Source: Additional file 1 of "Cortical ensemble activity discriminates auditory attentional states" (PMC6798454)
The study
The authors train freely moving mice to choose a left or right port for water, using either a sound cue or a light cue, and record the auditory cortex while the mice attend to sounds (sound block), ignore them as distractors (light block), or hear them without a task (passive block).

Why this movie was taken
It is the example recording of the imaging method. Excitatory neurons of the primary auditory cortex express the calcium sensor GCaMP6f (CaMKII promoter, AAV; brighter when calcium rises), seen through an implanted prism probe with a head-mounted one-photon miniature microscope. Greyscale, single panel. A printed label names the condition: the first frame reads "Attended" and the last "Passive"; whether an ignored section lies between is not known from these frames. Images were acquired at 20 frames per second; playback speed and any processing of this clip are not stated. Sounds lasted 100 ms. No clock or scale bar is visible; the maximal field is 1 × 1 mm.

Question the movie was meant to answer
What calcium activity can be seen in the same field of auditory cortex under the different listening conditions, and where?

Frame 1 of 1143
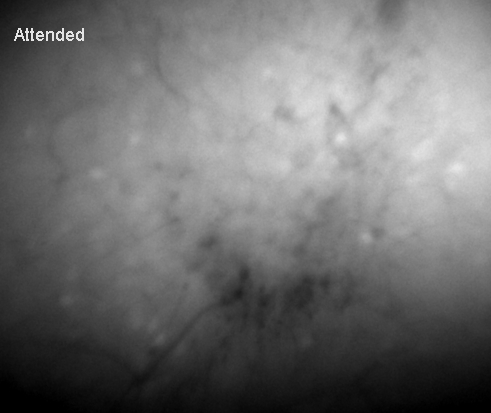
This is a patch of primary auditory cortex in an awake, freely moving mouse, and its excitatory neurons, mostly pyramidal cells, carry GCaMP6f. In auditory cortex generally, these cells receive sound-driven input from the auditory thalamus, excite one another, and are restrained by local inhibitory neurons, which the CaMKII promoter should leave largely unlabelled. When a cell spikes, calcium enters through voltage-gated channels and GCaMP6f brightens within tens to hundreds of milliseconds, then fades over several hundred more, so a 100 ms sound can leave a longer-lasting signal. The experiment asks whether the same cells respond differently when sound guides the choice of water port, is a distractor, or has no task attached.

Here the mouse is in the attended condition. A handful of compact spots, probably cell bodies, stand out from a diffuse glow, the clearest beside a dark vessel-like branch and others farther toward the brighter flank. The glow probably sums dendrites, axons and out-of-focus cells, since one-photon light is not confined to one depth. Blood vessels absorb light and appear as dark branches, including a long one leading into a dark patch. One frame cannot separate firing cells from those with high resting calcium or strong expression, nor show whether a sound has just played.

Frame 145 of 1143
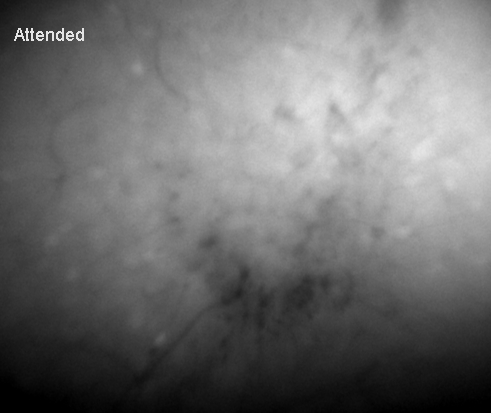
The excitatory cells fire in changing combinations, including two brief shared rises. About a third of the way through, many scattered cells brighten together on both sides of the field, and the diffuse glow rises on the brighter flank; most of this is gone well before the midpoint. A second rise follows about two thirds of the way through. It lifts the glow across both flanks by roughly 5 to 10% for about a dozen frames, but few compact cells stand out with it, so it probably comes mostly from dendrites, axons and deeper cells. The vessels stay in place, so tissue movement is an unlikely cause. Common input probably recruited these cells, perhaps a sound, but licking, movement or reward could do the same, and no cue marks the time.

The cell beside the vessel branch behaves differently: it brightens before the first rise, stays bright past it, then fades almost into the glow. GCaMP6f decays too quickly for a single spike to explain this if playback is near real time, so repeated firing is likely. Its fading also shows that its earlier brightness was largely activity, not just strong expression. Late on, a cell near the curved vessel newly brightens, still in the attended condition.

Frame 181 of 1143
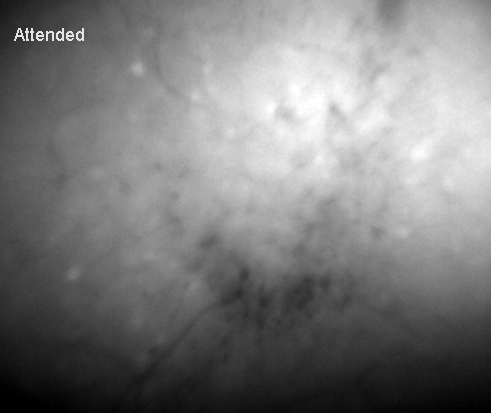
The excitatory network fires in two episodes, with overlapping but not identical members. In the first, cells around the small dark gaps in the brighter flank light up together, then fade over roughly the next dozen frames. If playback is near real time, that fast rise and slower decay fits GCaMP6f after a short volley of spikes. A cell on the far side of the dark patch also lights briefly and drops out.

The second episode is broader. The cell near the curved vessel, which had dimmed, and one toward the dimmer flank brighten first, followed by new ones near the end of the curved vessel. The diffuse glow then jumps across the whole field within about two frames. It gains most between the curved vessel and the gaps, but the dimmer flank rises by at least as large a fraction (about 17% against 11% around the gaps), so the shared drive reaches both sides. The glow probably sums many dendrites, axons and deeper cells active together. One cell farther out in the brighter flank stays bright across both episodes, suggesting repeated firing. Shared thalamic or recurrent input could recruit these cells, but sound, movement and reward remain indistinguishable here.

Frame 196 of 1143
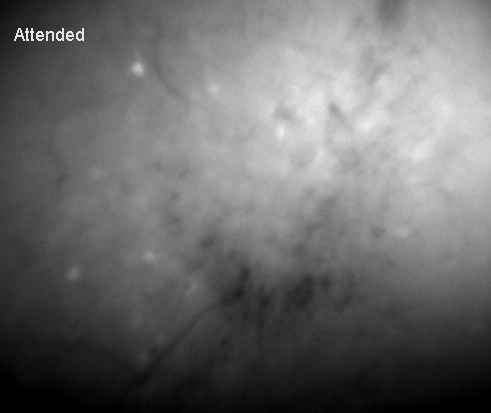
The shared burst is ending, but a few excitatory cells fire late as the population falls quiet. The diffuse glow around the gaps holds for a few frames and then fades, probably as spiking drops in many cells, calcium is cleared and GCaMP6f releases it. Local inhibition may help end the burst, but this label cannot show it.

Against that fall, a cell beside one gap, faint at first, flares over about eight frames and then begins a slower fade, which fits its own short volley of spikes. A cell near the end of the curved vessel joins it, while a neighbour that was bright there has dimmed. On the dimmer flank, one cell brightens and persists weakly, and another near the inner end of the long vessel lights only briefly. These late cells may be driven by recurrent input, or by a different event such as movement or reward.

The cell near the curved vessel brightens further as the glow falls, so it probably keeps firing after the burst.

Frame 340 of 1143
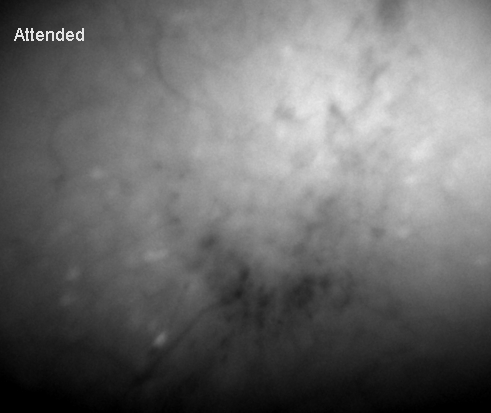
The excitatory population shifts from shared firing to sparse firing, with different cells active one or a few at a time. The glow around the gaps drops soon after the last note and stays low for most of this interval, so few of the many dendrites, axons and deeper cells contributing to it are probably active together. Against it, a cell above the gaps and one near the inner end of the long vessel light first. Next comes one far out in the brighter flank, then one between the gaps and the dark patch. The inner-end cell later fires again, and finally one lights beside the dark streaks in the brighter flank. Their largely separate timing suggests private combinations of synaptic input rather than one common drive.

The cell near the curved vessel dims gradually and is almost lost by the end, so its prolonged firing has probably waned. A cell beside the long vessel appears midway, weakens, then brightens again, suggesting renewed spiking. The glow around the gaps has risen modestly by the end, perhaps another weak shared episode; its trigger is unknown.

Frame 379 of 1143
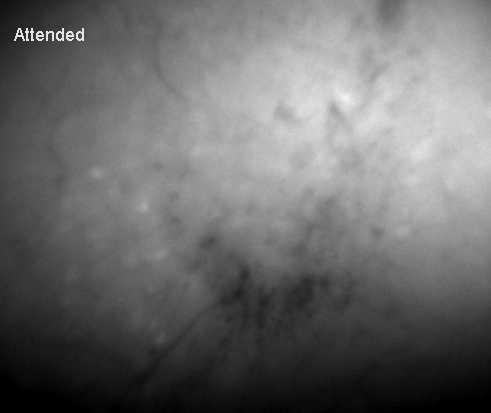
The excitatory population keeps firing sparsely, with cells dropping out and others replacing them, around two modest shared rises. The glow around the gaps first falls, so the rise I noted last time ends. Near the middle it climbs again by about 6% within eight frames, and late on a weaker lift reaches the middle of the field and the dimmer flank instead. Neither matches the large attended burst, but input is shared at moments.

The cell beside the long vessel loses more than half of its signal and several neighbours on the dimmer flank fade, as expected when spiking slows and calcium is cleared. Meanwhile a cell beside one gap lights briefly and fades within about a dozen frames, probably after a short volley. A cell beside the neighbouring gap then brightens abruptly and stays bright, which suggests repeated firing. Shortly afterward, cells far across on the dimmer flank switch on too.

Adjacent cells firing at different times argues against one drive reaching all of them equally. Selective sound input, recurrent input or behaviour could each recruit them; without cue times these cannot be separated.

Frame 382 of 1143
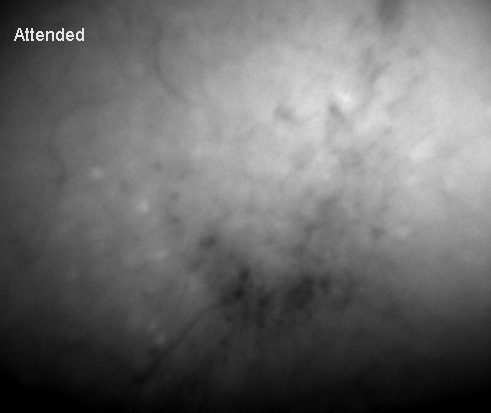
The excitatory population holds nearly the same state over these three frames, with no clear new cell firing and no shared burst. The cell beside the gap stays bright, perhaps slightly weaker, and the two clearest cells on the dimmer flank also persist. The diffuse glow around the gaps looks marginally lower, but the drop is too small to call the end of an episode.

If playback is near real time, this interval lasts only about 150 ms, comparable to or shorter than GCaMP6f's decay. The cells could therefore stay bright on calcium from earlier spikes, so their persistence here neither confirms nor rules out continued firing. What it does show is that no strong, widespread drive reached the network in this window. The mouse is still in the attended condition, and whether a sound has played remains unknown.

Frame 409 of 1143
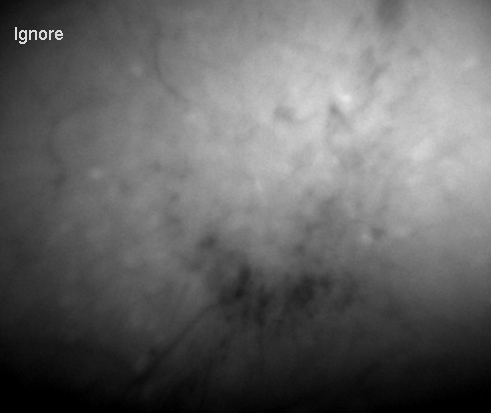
The recording now shows the ignored condition, in which sounds are distractors while the mouse follows light. The label changes and several cells and the overall glow differ at once, so this is probably a join between separate clips; those differences cannot be read as neurons switching off when attention shifts. The matching vessels confirm the same patch of cortex.

The ignored section opens with several excitatory cells already bright: one at the end of the curved vessel, one beside each gap and one far out in the brighter flank. They fade as calcium clears after recent spiking, but at different rates: the cell near one gap is down by about half within 16 frames, the vessel-end cell holds and then falls, and the far cell is still visible at the end. A common input just before the clip could have started them, perhaps a sound, but they need not have stopped firing together.

The cell at the tip of one gap and one on the dimmer flank are bright on both sides of the join, so they are either active in both conditions or have high baseline fluorescence. Late on, a cell beside a small dark spot near the dark patch brightens, suggesting sparse firing continues while sounds are ignored.

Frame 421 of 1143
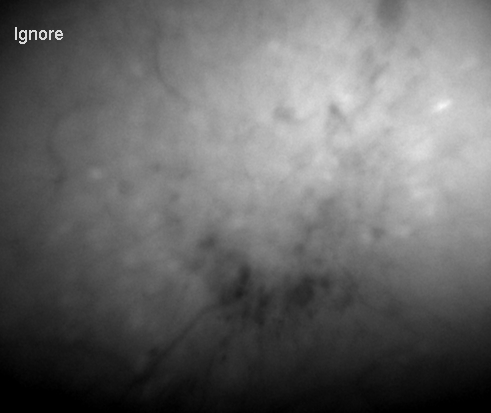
While the mouse ignores sounds, the excitatory population enters a clear shared rise. Within about eight frames the diffuse glow swells by 8 to 9% across the brighter flank, around the gaps and outward, and over the dark patch, while the dimmer flank gains only about half that fraction; by the end it is falling. The pattern probably reflects many dendrites, axons and out-of-focus cells taking in calcium together, with the drive concentrated on one side. Sound remains one possible trigger, as do movement and reward.

Far out in that flank, an excitatory cell that was indistinguishable from the glow climbs for about ten frames and outlasts the rise. If playback is near real time, that is roughly 500 ms, longer than GCaMP6f needs to peak after one spike, so a train of spikes is likely. Its elongated signal may include a proximal dendrite as well as the cell body.

The cell at the gap tip weakens. High baseline fluorescence alone therefore cannot explain its brightness across the join; part of it was calcium activity. The cell beside the small dark spot also fades, so the active set is turning over again.

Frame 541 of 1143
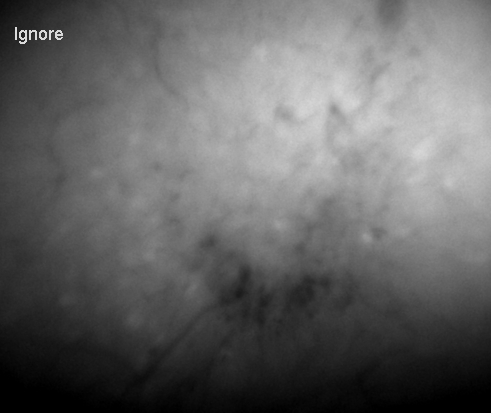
While the mouse ignores sounds, excitatory cells fire in a rotating sequence around another shared rise. The elongated cell far out in the brighter flank fades first. Then, about a fifth of the way through, the diffuse glow swells by roughly 10% around the gaps and over the dark patch, and more weakly on the dimmer flank; it stays raised for about 20 frames. Cells above the gaps light as it builds.

As it crests, a compact source flares within the nearby blurred patch, stays bright for at least 40 frames and declines slowly. If playback is near real time, that is about two seconds, too long for GCaMP6f to report one short volley, so this cell probably fired repeatedly. It also suggests that the patch includes at least one strongly active cell, not just mixed neurites. Several cells across the dimmer flank light with it, but most fade sooner, so they share the start of the event and not its duration.

Later, a cell just below the tip of the triangular gap brightens on its own. The cell near the dark patch lights early, drops out and returns by the end, now with a neighbour, which points to renewed spiking. Distractor sounds, movement and ongoing recurrent activity all remain possible triggers.

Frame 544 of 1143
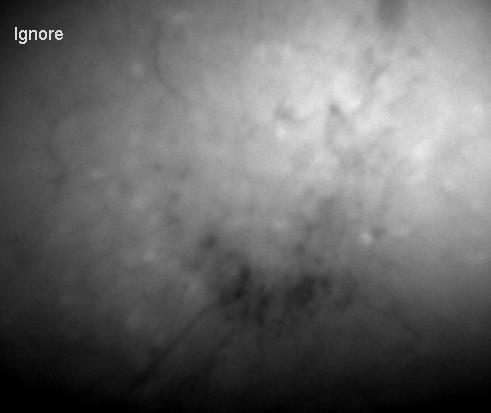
The excitatory population enters another shared burst while the mouse ignores sounds, this one sharply confined to one side. Within three frames the diffuse glow swells across the brighter flank, around the gaps and beyond them, probably as many dendrites, axons and out-of-focus cells take in calcium together. A cell just below one gap and another near the curved vessel emerge partway through and brighten further alongside the glow. If playback is near real time, this takes about 150 ms, matching GCaMP6f's rise after a synchronous volley.

The drive is uneven: the glow on the dimmer flank falls slightly and several cells there, including those around the long vessel, fade, while the cell beside the small dark spot near the dark patch simply stays bright. The vessels hold still and a global light change would brighten both sides, so the burst is probably neural. A distractor sound could be the trigger, showing that ignored sounds still reach this network, but movement or recurrent activity fits equally well without a cue mark.

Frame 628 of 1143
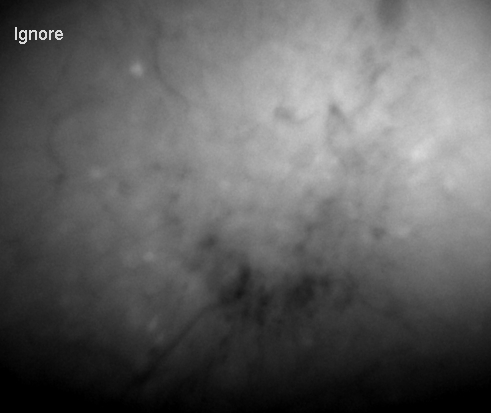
The shared burst ends quickly, the excitatory population returns to staggered firing, and then a second, wider burst follows while sounds are ignored. Within 14 frames the glow around the gaps has fallen, and the cell just below one gap fades with it. If playback is near real time, that is about 0.7 s, which suits a brief synchronous volley rather than sustained firing.

The compact source in the blurred patch then brightens on its own course and decays. Meanwhile a few cells above the gaps and a small group on the dimmer flank are bright, then mostly fade, perhaps through shared recurrent or sensory input.

About two thirds of the way through, the glow rises again within about six frames, this time strongest at the outer edge of the brighter flank and in the middle of the field, and reaching the dimmer flank too; half of it is gone six frames later. As it falls, the blurred patch brightens again, but the peak sits slightly beside the earlier one, so this may be an overlapping neighbour rather than the same cell. Finally, the cell near the curved vessel, faint until now, brightens strongly while the glow stays low. Distractor sounds could be driving any of these events, but no cue marks them.

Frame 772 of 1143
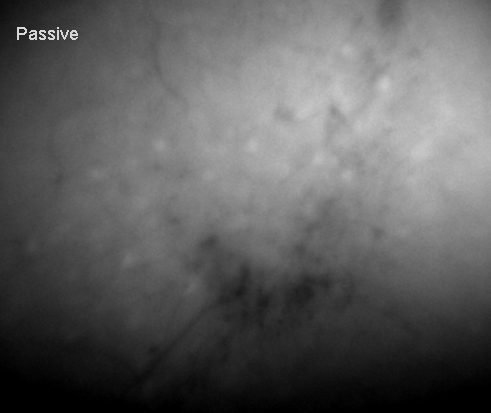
The recording now shows passive listening, with sounds heard but no task attached. As at the earlier join, this is probably a separate clip, so the changed set of bright cells cannot be read as the network reorganising. The passive section already shows scattered active or high-baseline excitatory cells on both flanks, including one beside the dark streaks, one below the gaps and others toward the dimmer flank. The glow around the gaps is lower by about 7%, but the contrast of the fixed vessels drops by about 10% at the same instant, so a change in focus or light level between clips explains the dimming at least as well as less activity.

Before the join, while sounds were ignored, brief shared rises kept recurring, and they were not all centred on the same tissue: one was strongest around the gaps and farther out, another over the dimmer flank, and later ones lifted both. The cell near the curved vessel faded, as expected when spiking stops, while the blurred patch brightened again. Just before the join, cells emerged beside one gap and just inside the curved vessel, suggesting partly shared input. A distractor sound, movement or recurrent activity could supply it.

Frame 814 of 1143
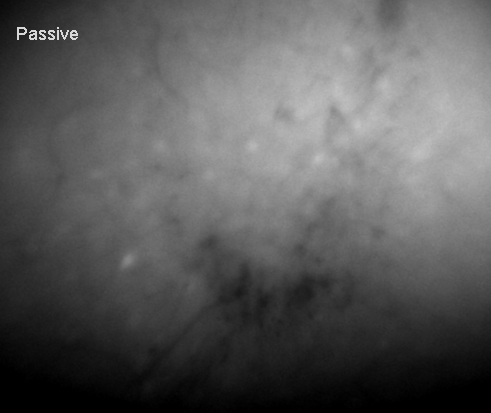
During passive listening, the excitatory population keeps firing sparsely, with active cells replacing one another and only one small shared rise. An elongated cell on the dimmer flank, out from the long vessel, brightens in two steps, the second about 16 frames after the first, and then weakens by roughly a third without being lost. If playback is near real time it is bright for over 1.5 s, and the second step shows that it fired again. Its shape may include a proximal dendrite. Around that second step the glow lifts slightly, more on the dimmer flank than around the gaps, and a neighbour farther toward the dimmer flank, which had dimmed, recovers and fades again; these cells probably share some input.

Meanwhile, the cell beside the dark streaks fades gradually and the one below the gaps is lost, so much of their brightness at the start of this section was calcium activity rather than baseline. A cell midway between the flanks brightens and then slowly declines. Late on, a cell beside the triangular gap flares and begins to weaken, fitting a short volley.

This staggered activity shows that cells fire without a task, but whether sounds, movement or recurrent input drive them remains unknown.

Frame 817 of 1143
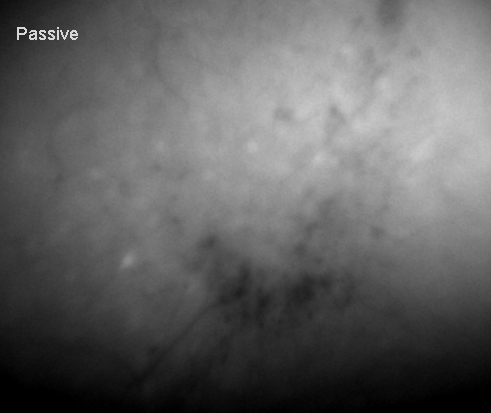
The excitatory population enters a shared rise during passive listening, clearer and faster than the small one before it. Within three frames the diffuse glow swells across the whole field. The largest absolute gain is at the outer edge of the brighter flank, but the dimmer flank gains proportionally more, about 7 to 10% against 3 to 5% around the gaps, probably as dendrites, axons and out-of-focus cells on both sides take in calcium together. If playback is near real time, this takes about 150 ms, fitting GCaMP6f's rise after a synchronous volley.

The compact cells beside and just below the triangular gap become harder to see as the glow rises around them, so they need not have stopped firing. The elongated cell on the dimmer flank barely changes although the tissue around it brightens, so it was either already active for other reasons or not recruited by this drive. A rise this even could include a change in light or focus, but the fixed vessels do not move.

Synchronous activity therefore probably occurs without a task; whether a sound, movement or recurrent input triggered it is unknown.

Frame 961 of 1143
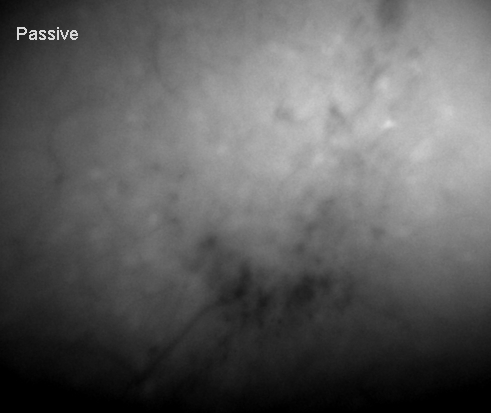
During passive listening, the excitatory population alternates staggered firing with repeated shared rises, and one of these is the largest so far in this condition. The glow climbs a little further, falls, then swells again within about six frames, lifting the dimmer flank by about 14%. A slower rise follows in the brighter flank. Then the glow surges, strongest around the end of the curved vessel: about 21 to 22% in the middle of the field and dimmer flank, against 10% around the gaps. It is half gone within about eight frames of its peak. These probably sum many dendrites, axons and out-of-focus cells, and their different centres suggest that different groups are recruited each time, perhaps by different inputs.

Among single cells, the elongated cell on the dimmer flank fades within about 50 frames, so its long activity has probably ended. As it weakens, a cell near the inner end of the long vessel brightens and declines. Cells above the gaps become prominent around the slower rise and fade, and a cell at the end of the curved vessel lights as the largest surge crests. Finally one beyond the triangular gap lights sharply while the glow is low, so it follows its own input. Sound, movement or recurrent activity could drive each event.

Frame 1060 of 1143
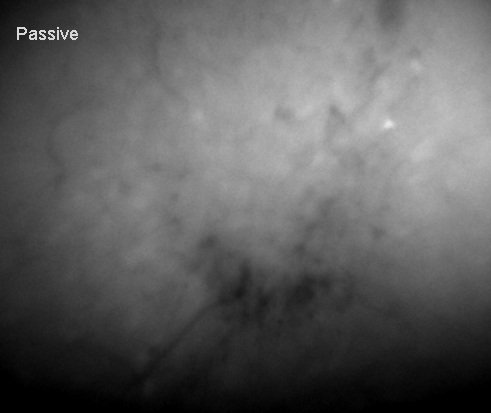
During passive listening, the excitatory population fires in staggered turns around one more shared rise, and one cell sustains or renews its activity while its neighbours come and go. The cell beyond the triangular gap dims about midway, then brightens again and is the clearest cell at the end. High baseline fluorescence would not produce that dip and recovery, so renewed spiking is likely.

Around it, a cell between the gaps flares first and fades. About a third of the way through, the wider glow then swells by some 15% in the middle of the field and the dimmer flank and 7% around the gaps, while the far brighter flank does not change. The cell at the end of the curved vessel climbs with it, peaks about a dozen frames after the glow and declines to a faint spot. If playback is near real time, this takes over two seconds, suggesting several spikes rather than one. Its place matches the cell that lit with the last large surge, but it lies beside, not on, the vessel-end cells seen while sounds were attended or ignored. As it fades, the cell beside the dark streaks is already lost, and another farther out brightens and weakens.

The spatially restricted rise points to shared input to one side, and the later cells to more selective input; sound and movement remain inseparable.

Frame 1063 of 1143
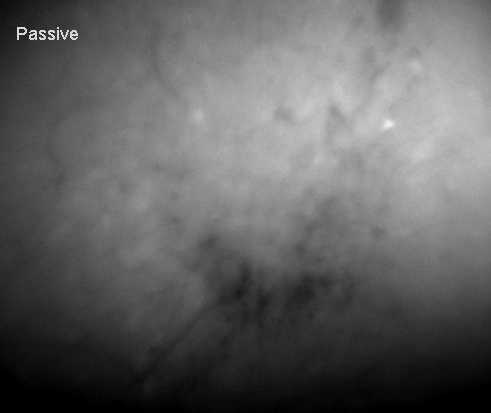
The excitatory population appears to enter another shared rise during passive listening. Over three frames the diffuse glow lifts across the field, most strongly around the end of the curved vessel and on the dimmer flank, which gain about 13 to 14%, against 8% around the gaps and 5% farther out. It probably reflects many dendrites, axons and out-of-focus cells taking in calcium together. The dimmer flank leads slightly, and the gaps follow. If playback is near real time, this takes about 150 ms, again fitting GCaMP6f's rise after a synchronous volley.

The cell at the end of the curved vessel, which had faded to a faint spot, brightens again with the glow, so it has probably been re-recruited. The cell beyond the triangular gap was already bright and changes little, so its activity began before this event and need not share its trigger.

The gaps and main vessels stay in place, making a large tissue movement unlikely, though a small focus change could add to the rise. A passive sound, movement or recurrent input could be responsible.

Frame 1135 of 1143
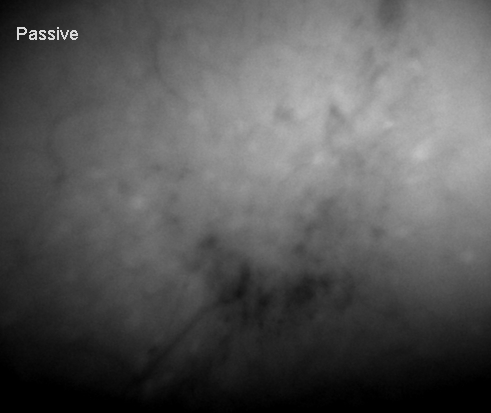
The shared rise gives way to another turnover of active excitatory cells during passive listening. The diffuse glow keeps climbing for about six frames, falls by half over the next ten and ends below its level before the rise. The cell at the end of the curved vessel stays bright for about a dozen frames and then fades into the glow. The cell beyond the triangular gap dims more gradually and is nearly lost by the end. If playback is near real time, its decline lasts over two seconds, longer than GCaMP6f's decay alone, so its firing probably tapered off rather than stopping at once.

Other cells take over: the compact source in the blurred patch strengthens midway and stays bright, while a dimmer-flank cell climbs, peaks late and begins to weaken. A cell farther below the blurred patch emerges only at the end. The cell just below the triangular gap persists throughout.

Overlapping but unequal time courses suggest cell-specific input alongside any shared drive. Sparse firing and brief shared rises thus appear in every condition, but without sound times this clip cannot show how attention changes sound responses.

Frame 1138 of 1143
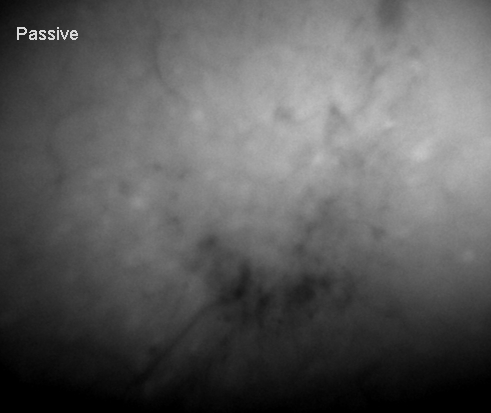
The excitatory population enters another shared rise during passive listening, already under way as this interval opens. The dimmer flank and the middle of the field gain first, then level off while the glow around the gaps goes on rising, so the two sides are not recruited at quite the same time. The gain is strongest around the end of the curved vessel, as in several earlier passive rises, and smaller than in the largest of them. It probably reflects dendrites, axons and out-of-focus cells taking in calcium together; the curved vessel also sharpens slightly, so a small focus change may account for part of it.

The cell at the end of the curved vessel, lost in the glow before, stands out again, suggesting renewed spiking. The bright dimmer-flank cell, the source in the blurred patch and the cell below it change little, so their activity began before this event. A sound, movement or recurrent input could be the trigger.

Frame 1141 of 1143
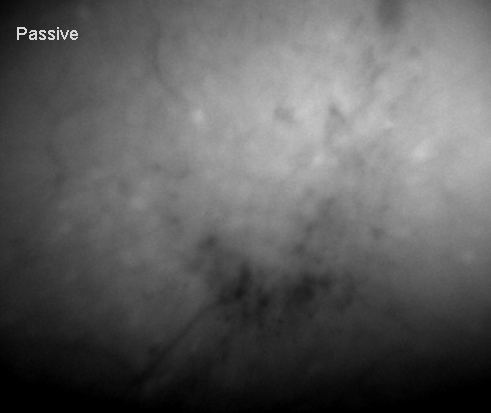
The excitatory cell at the end of the curved vessel keeps brightening while its neighbours hold or dim, so the rise noted last time is becoming more selective. That cell strengthens in each frame and is now one of the clearest in the field. If playback is near real time, its climb takes about 150 ms, fitting GCaMP6f still rising after a short volley of spikes. It also joined the last three large passive rises centred near it, but stayed dark in the first of that kind, so its recruitment is frequent and not automatic.

The diffuse glow stays high around and between the gaps, perhaps increasing slightly there, where a cell between the gaps is starting to emerge, while the dimmer flank loses a little. The cell just below the triangular gap and the source in the blurred patch persist. The bright dimmer-flank cell and the one far below the blurred patch look weaker, but small dark spots near the former also blur, so a slight focus change may contribute. The trigger remains unknown.

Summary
Excitatory neurons of auditory cortex combine thalamic and recurrent input, and GCaMP6f reports their spiking as a fast calcium rise and a slower decay. Through all three listening conditions, single cells fire in a rotating sequence, and brief shared rises in the diffuse glow recur every few seconds if playback is near real time. In striatum, such one-photon background sums activity in many axodendritic arbors (PMC6338468); the same probably holds here.

While sounds are attended (frames 1–382), shared rises peak near frames 47, 95 and 160, then at 179–185 in the largest of this section, followed by weaker ones. In the ignored section (383 to about 762), rises peak near 417, 453–461, 545 and 605, with more before the join. In passive listening (from about 763), clear rises peak near 829, 853, 891, 919 (the largest there), 995, 1069 and 1139. Single cells, such as the one beyond the triangular gap (from about 945 to 1135), stay active or fire again between them.

If playback is near real time, the whole clip lasts about 57 s and individual signals last from under one second to several seconds.

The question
The movie answers partly. It shows calcium activity in the same patch in every condition, in scattered cell bodies across both flanks and as a diffuse glow. The vessels match throughout to within a pixel. Compact active cells stand out in frames 1 and 379 (attended), 489 and 587 (ignored), and 961 and 1009 (passive). The glow does not always swell in the same place: rises at 409–417, 437–453 and 541–545 centre on the brighter flank, while those at 847–853, 909–919, 987–995 and 1059–1063 are strongest around the end of the curved vessel and reach the dimmer flank.

It does not show how attention changes sound responses: sound, movement and reward times are absent, and the sections are probably separate clips. The glow is also lower in later sections, but it drops in steps at both joins, the contrast of the fixed vessels falls with the second step, and it declines within sections too. Bleaching, focus or light level could explain that, so neither brightness nor the number of active cells can be compared fairly.

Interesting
1. The cell at the end of the curved vessel brightens in four passive rises (909–923, 987–1007, 1057–1071, 1133–1143) but not in four others, including one centred near it (847–853). Nearby vessel-end cells seen in the attended and ignored sections lie a few cell-widths or less away and are different cells. It may couple to only one kind of shared event. Confidence is low to moderate, given few events. Correlating each cell with the summed activity of the others, event by event and across days, would test it.

2. Neighbouring cells often fire at different times (340–379, 961–1060), suggesting cell-specific input, perhaps mixed sound tuning. I am fairly sure of the staggering, unsure of the cause. Mapping each cell's tuning with two-photon imaging, with movement tracked, would test it.

3. Shared rises have different centres, more often on the brighter flank in the ignored clip and nearer the curved vessel in the passive clip, though each section has exceptions (173–179 attended, 707–711 ignored, 879–891 passive). They could follow different sounds on a frequency map, behavioural state, or chance in short clips. I am fairly sure the centres differ and unsure why. Aligning each rise to the sound played, its frequency and the mouse's movement, over many trials in random block order, would separate these.

